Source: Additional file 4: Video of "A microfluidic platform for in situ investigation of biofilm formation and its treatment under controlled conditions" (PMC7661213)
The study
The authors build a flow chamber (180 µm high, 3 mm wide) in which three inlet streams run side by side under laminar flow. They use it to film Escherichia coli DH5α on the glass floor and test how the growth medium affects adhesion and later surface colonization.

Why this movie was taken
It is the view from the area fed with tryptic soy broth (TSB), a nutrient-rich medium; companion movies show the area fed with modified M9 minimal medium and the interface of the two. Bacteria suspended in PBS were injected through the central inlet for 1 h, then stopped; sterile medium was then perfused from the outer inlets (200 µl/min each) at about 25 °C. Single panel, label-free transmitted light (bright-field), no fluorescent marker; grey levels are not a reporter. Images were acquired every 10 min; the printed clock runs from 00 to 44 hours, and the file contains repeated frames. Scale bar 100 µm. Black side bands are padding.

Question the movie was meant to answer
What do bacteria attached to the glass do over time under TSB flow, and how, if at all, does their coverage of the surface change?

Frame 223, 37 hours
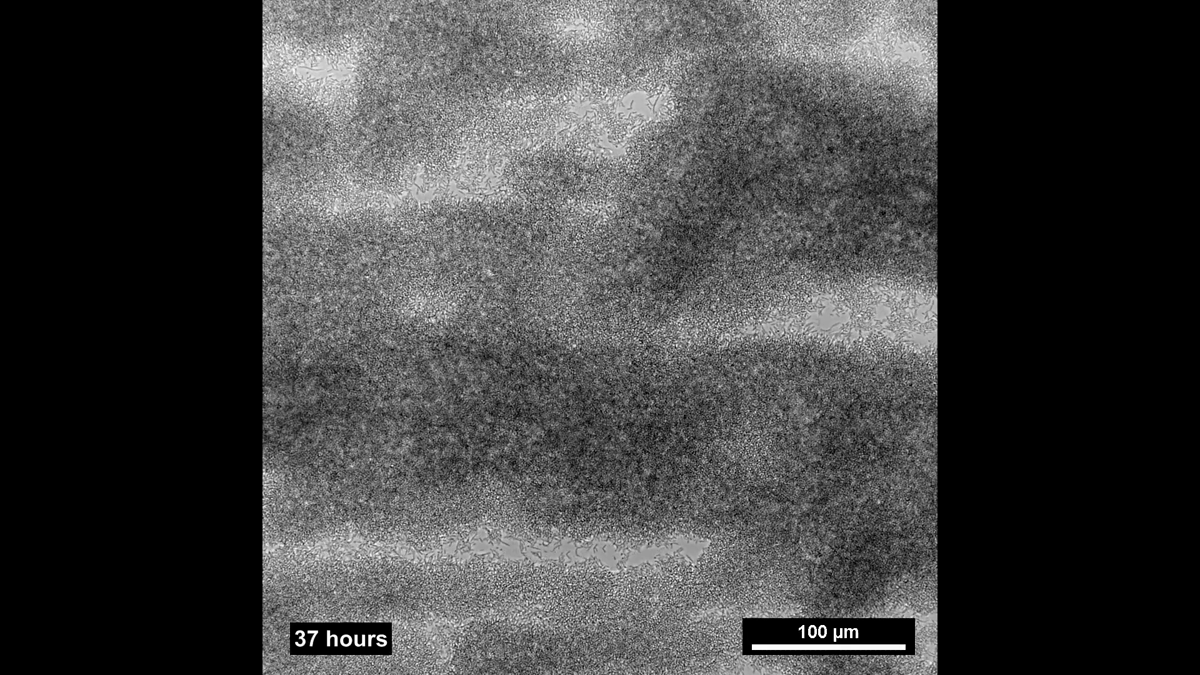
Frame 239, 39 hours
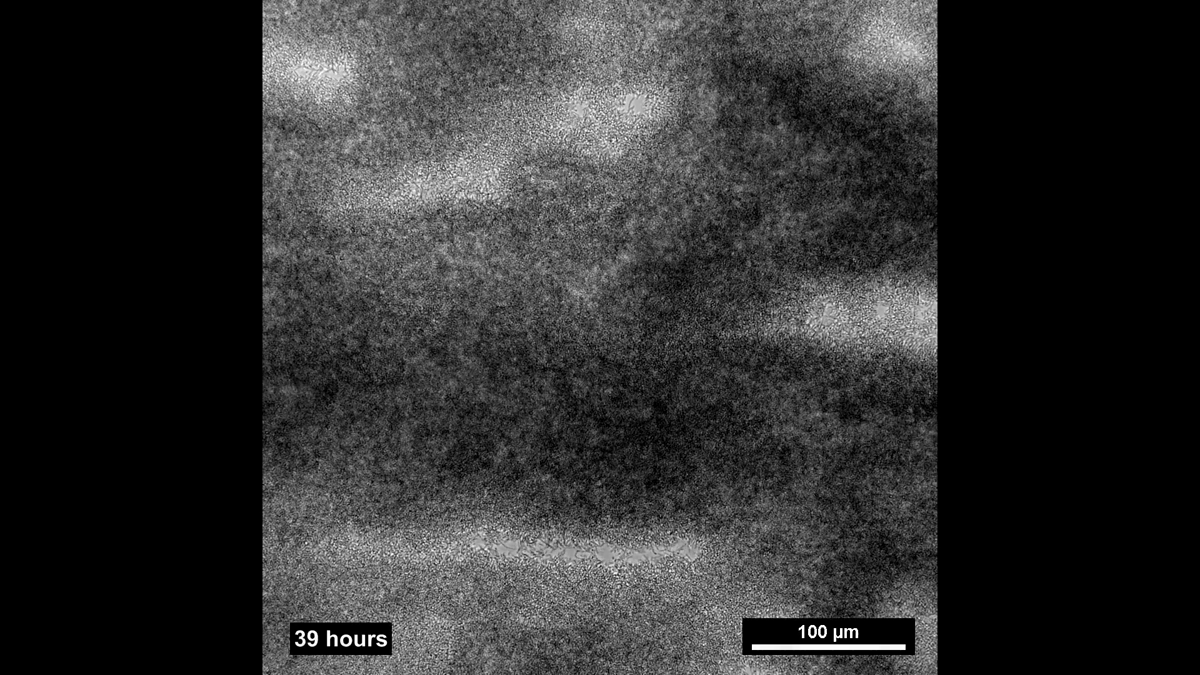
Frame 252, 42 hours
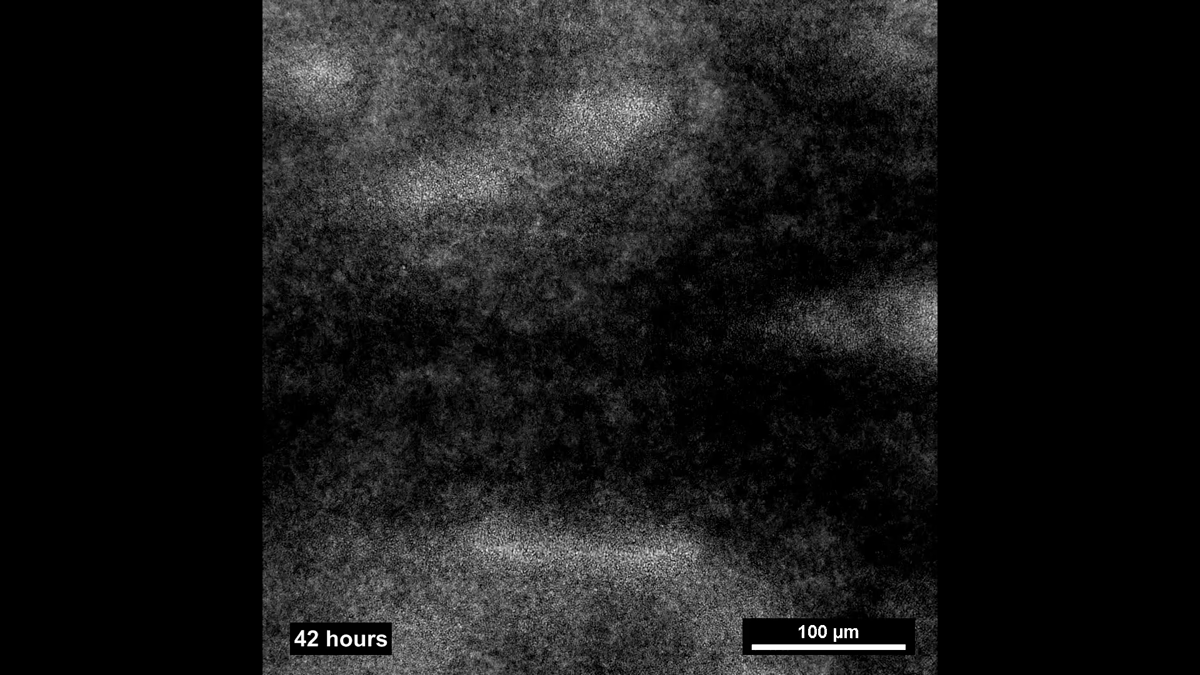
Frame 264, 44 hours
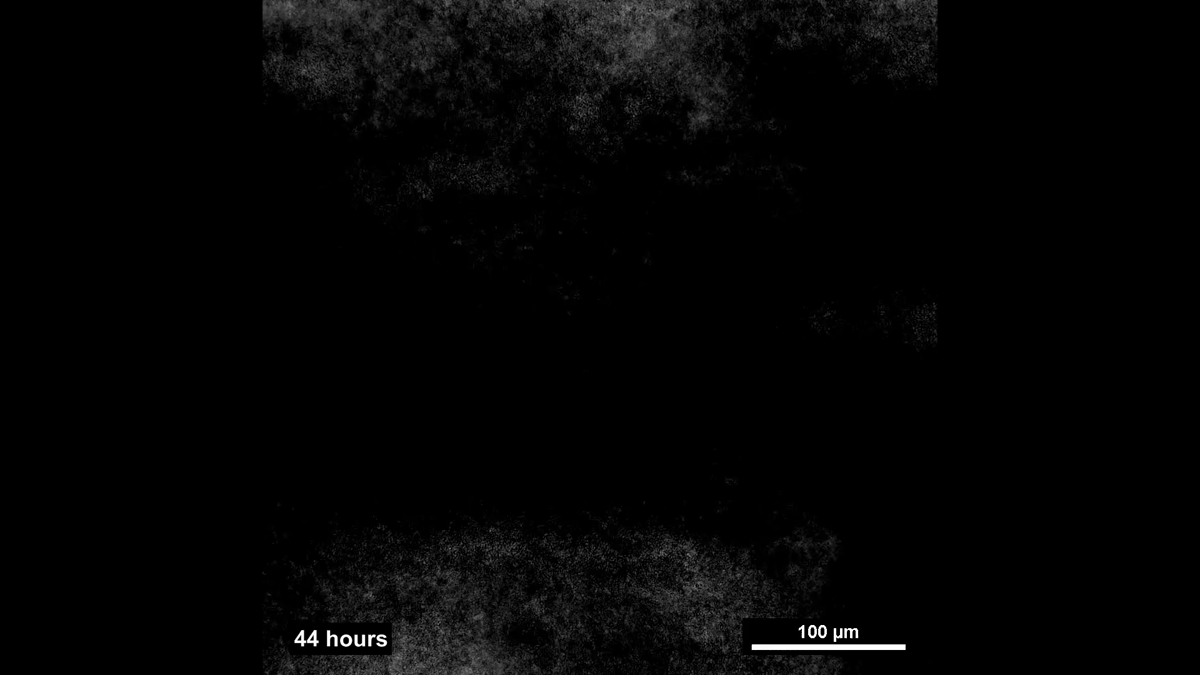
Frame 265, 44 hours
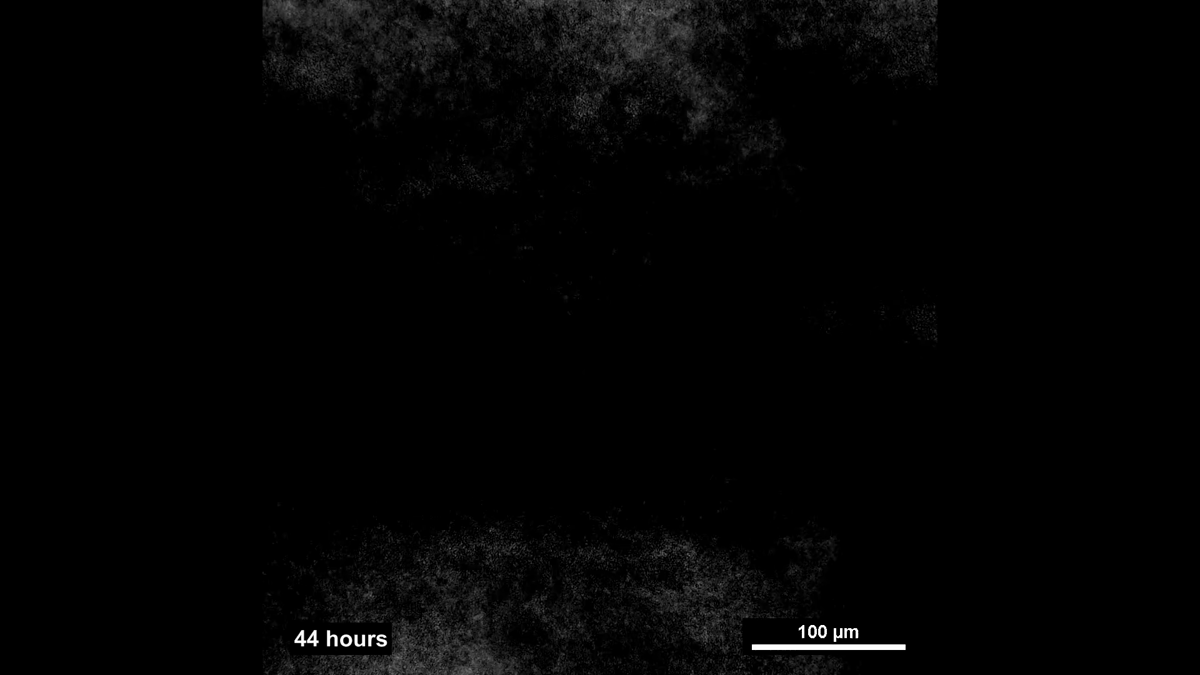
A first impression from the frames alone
The youngest cover goes from freshly closed to nearly black in about 3-4 h; the oldest cores took about 20 h. Seen: the lane right of centre closes at about 40-41 h and is still the brightest area at 42 h, but is almost black at 44 h. The old cores turned grainy at about 19-20 h and approached black only at about 40-42 h. Inference: at the fastest generation time seen (about 1.5 h), 3-4 h allows only two to three doublings, so local division alone probably cannot build the same optical depth. Biomass may spill over from neighbouring mats, shed cells may land in large numbers, or a loose canopy, streamers, suspended cells or growth on the opposite wall may lie in the light path. Thick neighbours may also block part of the illumination cone, and display clipping exaggerates the final drop. The late darkening may therefore not be simple thickening of the layer on the glass.

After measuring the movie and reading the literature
The last gaps in a film darken fastest
In one bacterial film fed rich broth, the last strips to be covered turned opaque in about four hours while the first took about seventeen, and bare glass stayed bright until cells entered it, but the movie cannot show whether the extra cells moved in from the sides.

What cannot be decided comes first: this movie has no height information, its darkest values are cut off, and no growth rate in broth at 25 °C is available. Where the late biomass comes from is therefore inferred.

What is seen is that the last-covered glass darkens fastest. In this one field, tiles that began to dim at 20-26 h took 17.5 h to fall from 90% to 10% of their starting grey (97 tiles), and those that began at 39-41 h took 4.3 h (18 tiles). All 700 tiles ended within 40.2-45.2 h. The reader's lane follows this course, though by 42 h it was dimmer than two other gaps. The TSB half of the interface movie shows the same trend with looser timing. M9 shows no such burst, but only 96 of 700 tiles there darkened fully and gaps were still open at the end.

The lamp did not fade, since the M9 half stayed bright. The display floor exaggerates the end, but adding back hidden light leaves the latest tiles doubling their density in 0.8-1.3 h. Early coverage doubles in 3.4-4.2 h. Against the reader's unverified 1.5 h generation time the excess is less than twofold, so local growth is not refuted.

Bare glass limits the alternatives. In three of three tracked patches it kept at least 95% of its light until cells entered, while nearby mats fell to 37-57%. Shadow, a canopy, suspended cells or growth on the opposite wall were therefore minor before closure. After closure none of these is excluded. Density then doubled in 20-35 min in two patches and about 1 h in the third; these small patches were picked as the last bare ones, so this is partly selection.

Biomass coming in from the sides is my best guess, at 45%. The lane narrows and clear tiles dim faster beside denser ones, but shadow could give both. A sliding-flank model fits better than growth after frame 246, yet by then the flanks sit at the display cap, which favours sliding, and in earlier intervals growth fits about as well. The speed-up is not established. Low-texture glass in M9 also slowly lost several percent of its light, which keeps some shadow possible.

The paper plots coverage near 100% at about 40 h and calls the final TSB film more opaque; it does not report darkening rates. Bright-field density as a biomass measure is known, and mats merging is ordinary. Raw images and confocal stacks at 39-45 h would decide between spreading, thickening and shadow.

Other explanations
1. Local division and thickening alone, about 20%: needs 0.8-1.3 h doublings at tile scale. Early coverage is slower (3.4-4.2 h), but that includes loss of cells; growth in TSB at 25 °C was not measured (Fig S7 is at 37 °C). Not refuted.
2. Shadow from thick neighbours in the illumination cone, about 20% as main cause: small before closure (loss at most 5% in 3 of 3 patches), but may grow sharply after frame 246 as mats near the display floor. Against: bare M9 glass beside the TSB half kept 97-98% in frames 262-290. For: the neighbour correlation, the slow M9 loss.
3. Canopy, streamers, suspended cells or growth on the opposite wall, about 10%: a field-wide layer before closure would have dimmed bare glass; 3 of 3 patches show no more than 5% loss. Arrival after closure is not excluded, and the narrow 40-45 h window over the whole TSB field fits it.
4. Shed cells landing in numbers, about 5%: in the zoomed views cells enter patches from the edges, seen by eye, not counted.
5. Lamp, exposure or splice: refuted by the M9 half. Display floor: real and exaggerates the final drop, but the order survives adding 0-75 grey.

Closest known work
PMC7661213 (source, opened): same movie; reports coverage and end-point opacity, not darkening rates.
PMC13251385 (opened by passages), nearest in method: converts bright-field transmittance to biofilm OD with camera-noise correction and checks it against confocal volume; regional darkening there depends on vertical growth. Differs: no flow gaps in the passages read.
PMC11735801 (opened by passages): Bacillus subtilis film under laminar flow, mean thickness grows about linearly over seven days. Differs: species, channel, no late gap filling in the passages.
PMC11263347 (opened by passages): E. coli monolayers under flow at 37 °C in M9 with glucose, about 40 min doubling of dividing cells.
PMC7070081 (opening of abstract only): Streptococcus mutans colonizers forming microcolony communities.
Left as new: only the measured late-fast darkening and narrow end window in this TSB field. The search was limited to titles and abstracts of open papers.

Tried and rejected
Lamp or exposure fade: rejected. Shadow or canopy before closure: small, 3 of 3 patches. Exact black offset from contrast: intercepts disagree (-34 to -108), so a range was used. Sliding against growth in the lane: not decisive, because the display floor caps flank density. Movement of blotches as a sign of suspended material: dark mats change over an hour while the lane does not; not decisive. Neighbour correlation cannot separate spreading from shadow; in the a check version it weakened late (0.61 to 0.45). Strict texture threshold for bare glass ran out of pixels before the drop, so fixed pixels were followed.

